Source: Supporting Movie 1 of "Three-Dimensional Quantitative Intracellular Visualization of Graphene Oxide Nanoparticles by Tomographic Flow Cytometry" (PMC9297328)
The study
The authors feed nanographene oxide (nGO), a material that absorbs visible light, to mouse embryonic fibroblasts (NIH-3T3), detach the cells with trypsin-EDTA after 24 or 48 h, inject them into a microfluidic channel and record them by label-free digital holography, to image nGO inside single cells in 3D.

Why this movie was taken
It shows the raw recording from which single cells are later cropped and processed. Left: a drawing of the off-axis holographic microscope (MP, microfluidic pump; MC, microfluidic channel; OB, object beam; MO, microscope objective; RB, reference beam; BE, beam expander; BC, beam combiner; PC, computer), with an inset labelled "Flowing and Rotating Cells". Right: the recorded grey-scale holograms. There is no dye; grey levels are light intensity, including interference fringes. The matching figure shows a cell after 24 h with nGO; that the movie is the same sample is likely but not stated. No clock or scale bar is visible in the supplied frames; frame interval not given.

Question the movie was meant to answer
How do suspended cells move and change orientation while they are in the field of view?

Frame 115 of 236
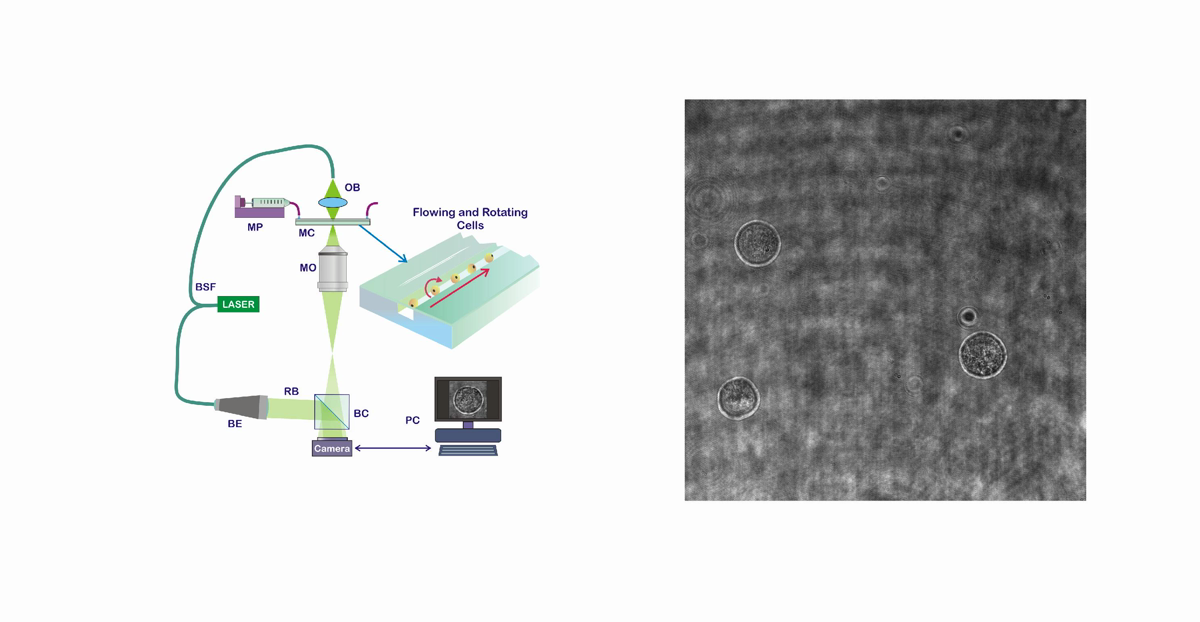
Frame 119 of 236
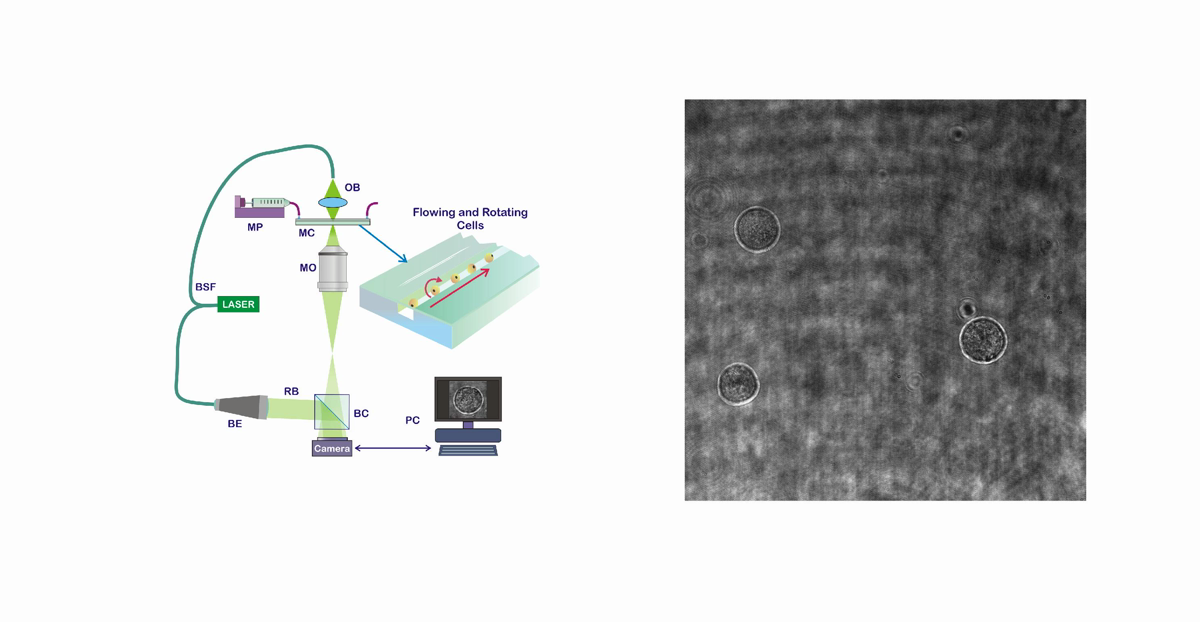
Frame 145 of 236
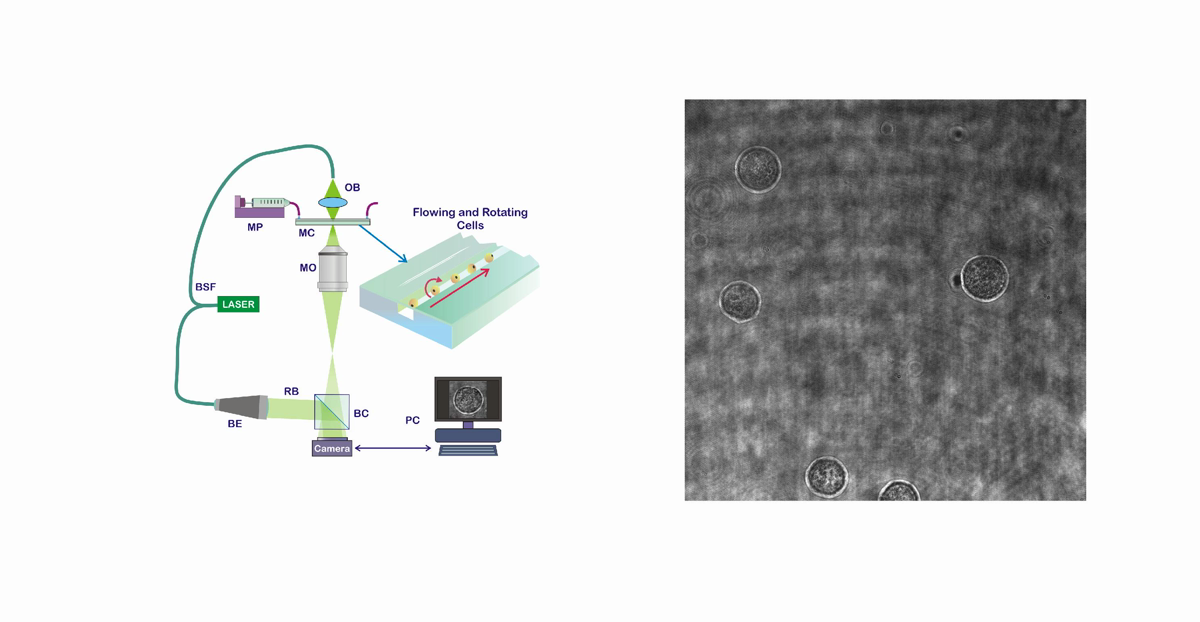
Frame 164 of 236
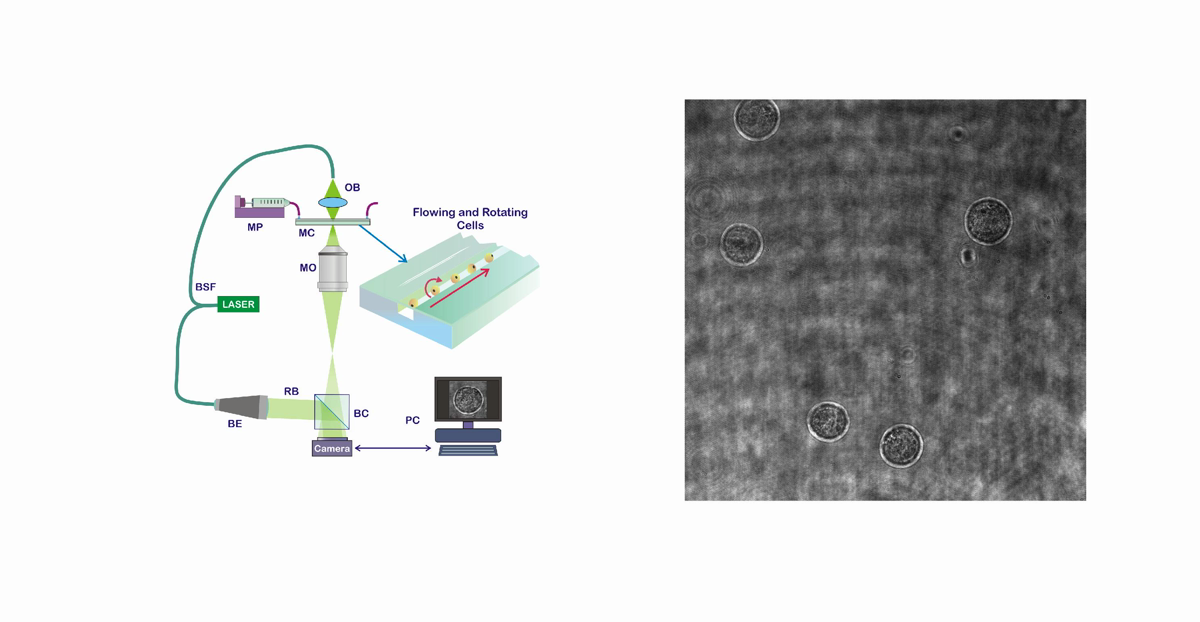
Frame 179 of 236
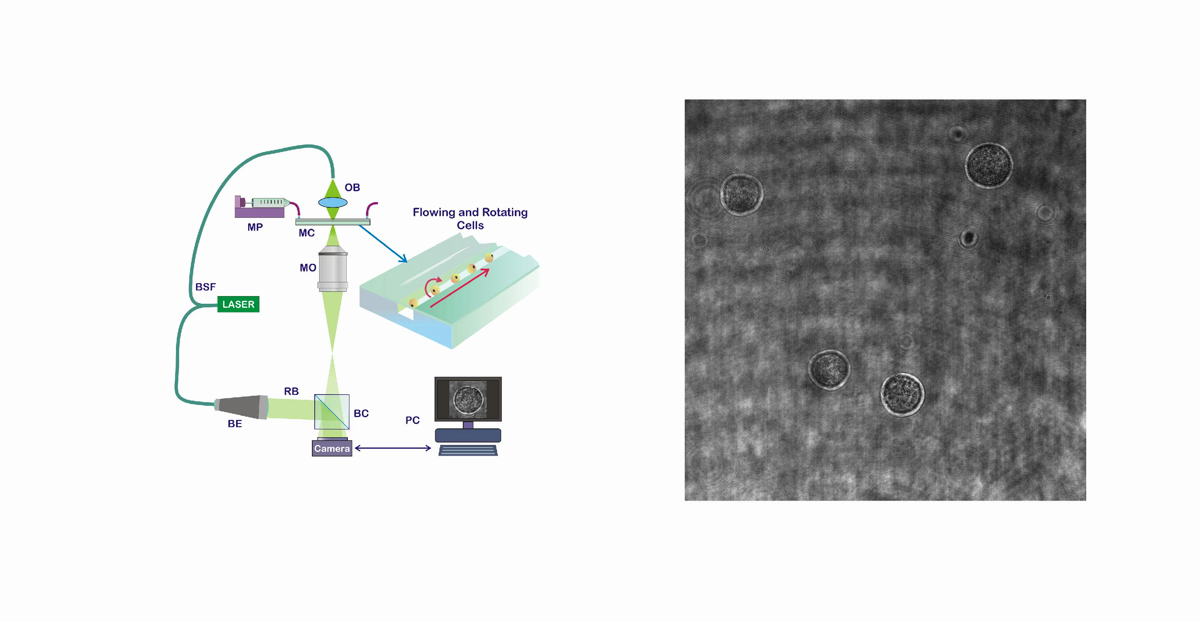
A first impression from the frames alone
The dark body steps aside for the third cell, then returns to its original lane. Seen: the body holds one straight lane through about frame 115. As the third cell passes, it is pushed sideways by roughly a quarter of a cell diameter (greatest near 142-148). By about 162-168 it is back in the same lane, within a few hundredths of a diameter by eye, and it stays there to the end. Established: slow viscous flow is reversible, so two smooth particles that meet only through fluid should separate with no net sideways shift, whereas rough contact or brief adhesion usually leaves a lasting one. Inference: the near-complete return favours a thin fluid film throughout and argues against sticking to the membrane or glycocalyx. The notes described the parting but not the return, and left brief contact open. If the body is an nGO clump, this would be an encounter with a cell surface without capture.

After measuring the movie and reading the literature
Small body swerves around cell, then returns
In one recorded meeting, a slow dark speck is displaced about 5.5 micrometres as a faster cell passes and comes back to its own lane, but the cell ends in a different lane, so the movie does not show that the two never touched or stuck.

What could not be tested comes first. Whether body and cell touched needs their heights, many encounters and bead controls. The movie's resolution defeated refocusing and the other four movies are single-cell crops.

The reader's observation is correct. The dark body holds its lane to within half a pixel, swings aside 11 pixels (0.24 cell diameter, about 5.7 um if the panel is the stated field), peaks at frame 144, and is back by frame 168 with at most 0.3 pixel left. It is seen going around the rim. That is 1 of 1 for this body. A second speck, beside cell 2, swings about 13 pixels and returns to within about 3, though its lane was drifting before and after. A third speck did otherwise: it followed cell 1 at the cell's speed for about 40 frames, then fell behind. So two of three noticed meetings were passes without capture.

The interpretation outruns the evidence. Reversibility concerns the pair, and the reader followed one partner. Sideways separation goes from about 14 to 20 pixels at equal distances, because the cell moves. Part arrives as a 3.4-pixel step in six frames, the largest in any of five cells, confirmed from the far arc of its rim. Against this, control cells drift 1 to 5 pixels over the same range, and drift correction leaves about 3. The second pair cannot settle it, since its sign depends on the baseline chosen.

Other measurements also cut both ways. The cell slows to the body's pace on meeting, as near-contact would give, but cell 1 stalls alone. The body keeps its normal speed as the cell side-steps at exit, against a tether, yet speeds up just afterwards, which wake drag or short attachment could both give. The body is elongated and tumbles, so a rule for smooth spheres does not apply.

Seen: a swing, a return, separation without lasting capture, and a cell that changes lane. Untested: film or contact, common height, wake flow, and the body's identity. I put brief rough contact slightly ahead of an unbroken film, without conviction.

Figures 1-3 and the parts of text and supplement read do not mention encounters; Figures 4-5 were not opened. Simulated blood-cell collisions show the same swing and near return. What is left as new is one measured example: real, but ordinary.

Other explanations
1. Unbroken film, reversible (reader). For: body lane restored (1 of 1). Against: pair separation widened; body elongated and tumbling, so the smooth-sphere rule does not apply; film below resolution. About 35%.
2. Brief rough contact, no capture. For: stall at 31-33 px, cell slowed to body speed, outer exit lane in pair 1. Against: control drift of 1-5 px; cell 1 stalls alone; pair 2 does not settle it. About 45%.
3. Brief sticking on exit. For: cell 3 slows at 150-157, and the body then speeds up to 1.4-1.7 px/frame at 156-159, before most other cells speed up; another speck is carried behind cell 1. Against: at 150-153 the body keeps its normal 0.8-0.9 px/frame, the cell's step is away from it, and separation follows promptly. Wake drag gives the same speed-up. About 15%, overlapping 2; not excluded.
4. Wall or cell-shape event moving cell 3. For: cell 1 stalls alone; cells 4 and 5 drift. Against: largest step in any cell and timed to the exit. About 20%.
5. Different heights, optical overlap only. Against: the body is deflected and the cell slows. Height unmeasured. Under 5%.
6. Tracking artefact. Against: body visible around the rim, right-arc fit. Under 3%.

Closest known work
Nearest opened: PMC7093031 (passages). Simulated pair collisions of red cells and platelets in shear: displacement, then near return, smaller final shift for stiffer pairs. Same: swing, near return, small net shift. Differs: simulated blood cells, velocity-gradient direction, no channel-wall setting for the pairs. 
PMC5511268 (passages): simulated microparticles captured in flow between red cells in capillaries; relates only to the speck trailing cell 1.
PMC5555679 (abstract only): spheroids repelled from rough walls.
Left as new: one measured example with a suspended fibroblast and an unidentified dark body. The reversibility rule and its breaking by roughness are established knowledge; searches did not return the classic papers, so none is cited.

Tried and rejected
Refocusing for height: twin-image symmetric, unusable. Cell slowing as proof of contact: rejected, cell 1 stalls alone. Pair 2 as support for lasting widening: withdrawn. Its separation is 17-18 px at |dy| 40-48 before and about 20-21 px at 38-55 after, but was 24.8 px at |dy| 98 before, and the speck itself drifts from 77 to 72 px before and 75 to 67 px after, so the sign depends on the baseline. My earlier view that the body's speed-ups were mostly pump pulsing is corrected: its speed relative to cell 2 also rises. Lift of cell 3 to a faster lane: in frames 158-168 it covers 39.8 px against 31.8 (cell 1) and 35.2 (cells 2 and 4), whereas in 80-110 it matched cell 1 (72.6 vs 71.0); suggestive, height unmeasured.

